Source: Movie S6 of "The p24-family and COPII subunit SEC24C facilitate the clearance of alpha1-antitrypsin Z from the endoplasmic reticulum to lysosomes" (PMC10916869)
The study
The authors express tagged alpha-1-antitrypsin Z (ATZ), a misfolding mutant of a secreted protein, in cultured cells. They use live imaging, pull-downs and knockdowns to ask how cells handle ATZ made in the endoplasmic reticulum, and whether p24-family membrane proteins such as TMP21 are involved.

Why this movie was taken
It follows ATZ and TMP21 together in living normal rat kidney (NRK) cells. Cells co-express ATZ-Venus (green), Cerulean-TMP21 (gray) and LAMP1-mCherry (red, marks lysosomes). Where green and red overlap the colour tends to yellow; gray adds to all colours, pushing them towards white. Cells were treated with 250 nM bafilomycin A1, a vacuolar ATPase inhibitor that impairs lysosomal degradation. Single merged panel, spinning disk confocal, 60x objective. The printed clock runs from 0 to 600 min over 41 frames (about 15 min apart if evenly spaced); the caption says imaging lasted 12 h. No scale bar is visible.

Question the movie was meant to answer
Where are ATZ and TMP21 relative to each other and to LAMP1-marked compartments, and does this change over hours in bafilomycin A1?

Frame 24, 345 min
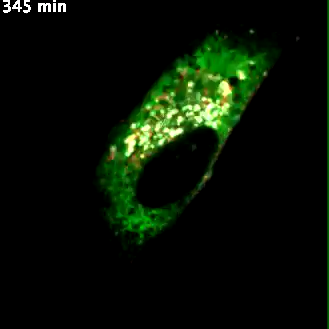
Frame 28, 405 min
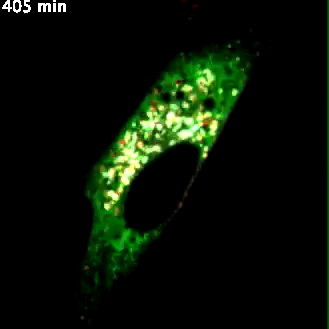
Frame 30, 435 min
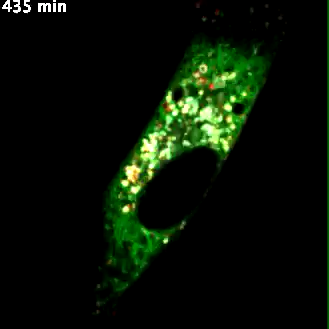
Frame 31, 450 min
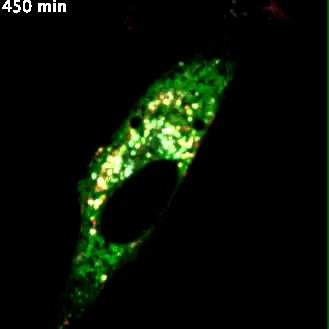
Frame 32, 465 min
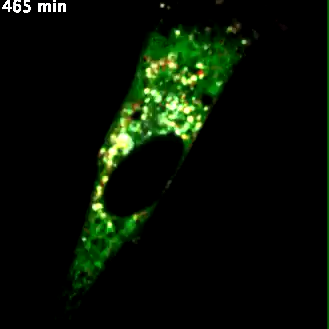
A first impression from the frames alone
Isolated peripheral puncta change from mainly LAMP1-only to carrying TMP21, often with ATZ. Frames: isolated outlying spots at 0-60 min are mostly LAMP1-only, whereas pale or mixed puncta lie at or beyond the front from about 315-330 min and are common by 435-600 min. These spots are uncrowded, so overlying ER explains their mixed signal poorly. Inference: an ER-Golgi cycling p24 protein may reach endolysosomes and disperse with them when degradation is blocked, or these may be post-Golgi carriers. Some early spots may belong to a neighbour, and Cerulean-Venus bleed-through is not excluded.

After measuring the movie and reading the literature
Edge lysosomes gain misfolded ATZ and TMP21
In one cell treated to block lysosome breakdown, small lysosomes at the cell edge come to hold the misfolded protein ATZ and, less uniformly, its transport partner TMP21, and the paper's own Figure 3E already shows these spots.

What could not be tested comes first: there is one cell, no untreated cell and no single-colour control, so neither a role for the drug nor complete freedom from bleed-through is shown. The stricter test also shrank the effect.

At the start, most lysosomes at the thin rim of this NRK cell show LAMP1 alone. By the end most hold ATZ, and about two thirds hold TMP21 as well. Because gray is the only channel that adds blue, the merge can be taken apart. Counting any red spot, Cerulean rises from 26 of 72 in the first hour to 65 of 68 at 510-600 min. But gray adds red too, so this choice favours TMP21. Choosing spots by LAMP1 excess, Cerulean goes from 24 of 78 to 27 of 43, stays at 21-31% until 405 min, and rises only from about 420. ATZ is the clearer gain, 15% to 86%; both together go from 3% to 63%; spots with neither fall from 56% to 14%. Reading blue five pixels aside gives 0-9%, so crowding is not the cause. Spots recur between frames and are not independent.

The first reader was therefore right about direction, but put the TMP21 change too early and too high. Bleed-through is a live though minor rival: bright ER leaves the blue channel almost empty, yet all late Cerulean-positive spots in the strict set also carry ATZ.

Other movies give thin support. HeLa cells rise from 5% to 21%. The TMED9 movie cannot be scored, since TMED9 coats the surface, and its ATZ gain equals the shifted control; with 3-methyladenine nothing is gained.

The simplest reading is that ATZ and part of its p24 partner reach endolysosomes and accumulate in them. Whether bafilomycin blocks their breakdown or just protects the tag, and whether filled lysosomes move outward, are untested.

This is the paper's own result. The text places ATZ in lysosomes over 8-12 h in the TMP21 and TMED9 co-imaging experiment. Figure 3E is this very cell; its zoom is on the rim, and the arrowed spots match frame 38. In the HeLa figure the arrows mark ATZ with LAMP1 and TMP21 is faint there. Only the count over time is added. Nearest other work: p24 partners travelling with misfolded prion protein and TMED9 degraded in lysosomes.

Side note: figure panels at 4, 8 and 12 h resemble frames stamped 180, about 370 and 555 min, so the clock or the labels are off; times here are the printed clock.

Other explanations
1. Tag protection: bafilomycin spares a luminal tag in lysosomes already receiving TMP21 (about 50%, compatible with the above). For: inference from the N-terminal tag and the drug's action. Against: slow rise fits accumulation better than instant dequenching. Test needed: untreated or drug washout; not available.
2. Bleed-through of Venus or mCherry into Cerulean explains much of the late TMP21 rise (about 15%). For: late Cerulean spots in the LAMP1-selected set all have ATZ too (Cerulean without ATZ 0.00 at 510-600), the Cerulean rise follows ATZ, saturated spots, no single-colour control. Against: ER bound; Cerulean without ATZ 0.23 at 420-495 (n=22); Cerulean channel of Fig. 3E is dim but spot-like.
3. Post-Golgi or ER-Golgi carriers for some spots (about 15%). For: only 0.56 of late near-edge red-detected spots keep LAMP1 excess with both others. Against: LAMP1 in all arrowed spots of Fig. 3E.
4. Neighbour's lysosomes make up the early red class (about 10%). Against: same trend within 20 px of the body.
5. Chance overlap or ER haze (under 5%). Against: shifted control.

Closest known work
PMC10916869 (source, opened): nearest; same cell and same spots. Left as new: only the count of edge spots over time.
PMC6541436 (opened, passages; abstract): misfolded prion protein travels towards lysosomes with ER-derived chaperones and cargo receptors, TMED10 (TMP21) needed for transit. Differs: GPI-anchored client, surface route.
PMC12052135 (opened, passages): TMED9 degraded in a bafilomycin-sensitive way after BRD4780. Differs: TMED9, drug-induced.
PMC12578312 (opened, passages): ATZ builds up in LAMP1 endolysosomes in bafilomycin. Differs: no TMED shown in passages read.
PMC9888432: TMED9 review, seen in search only.

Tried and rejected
First segmentation mixed ER wisps with spots. Detection on the red channel inflated the TMP21 rise because gray adds red; repeated on LAMP1 excess with three blue cut-offs, which halved the rise and delayed it. S5 failed as a replicate because TMED9 covers the cell surface. Not run: tracking of single spots (frames too far apart), untreated comparison and unmixing controls (not available).

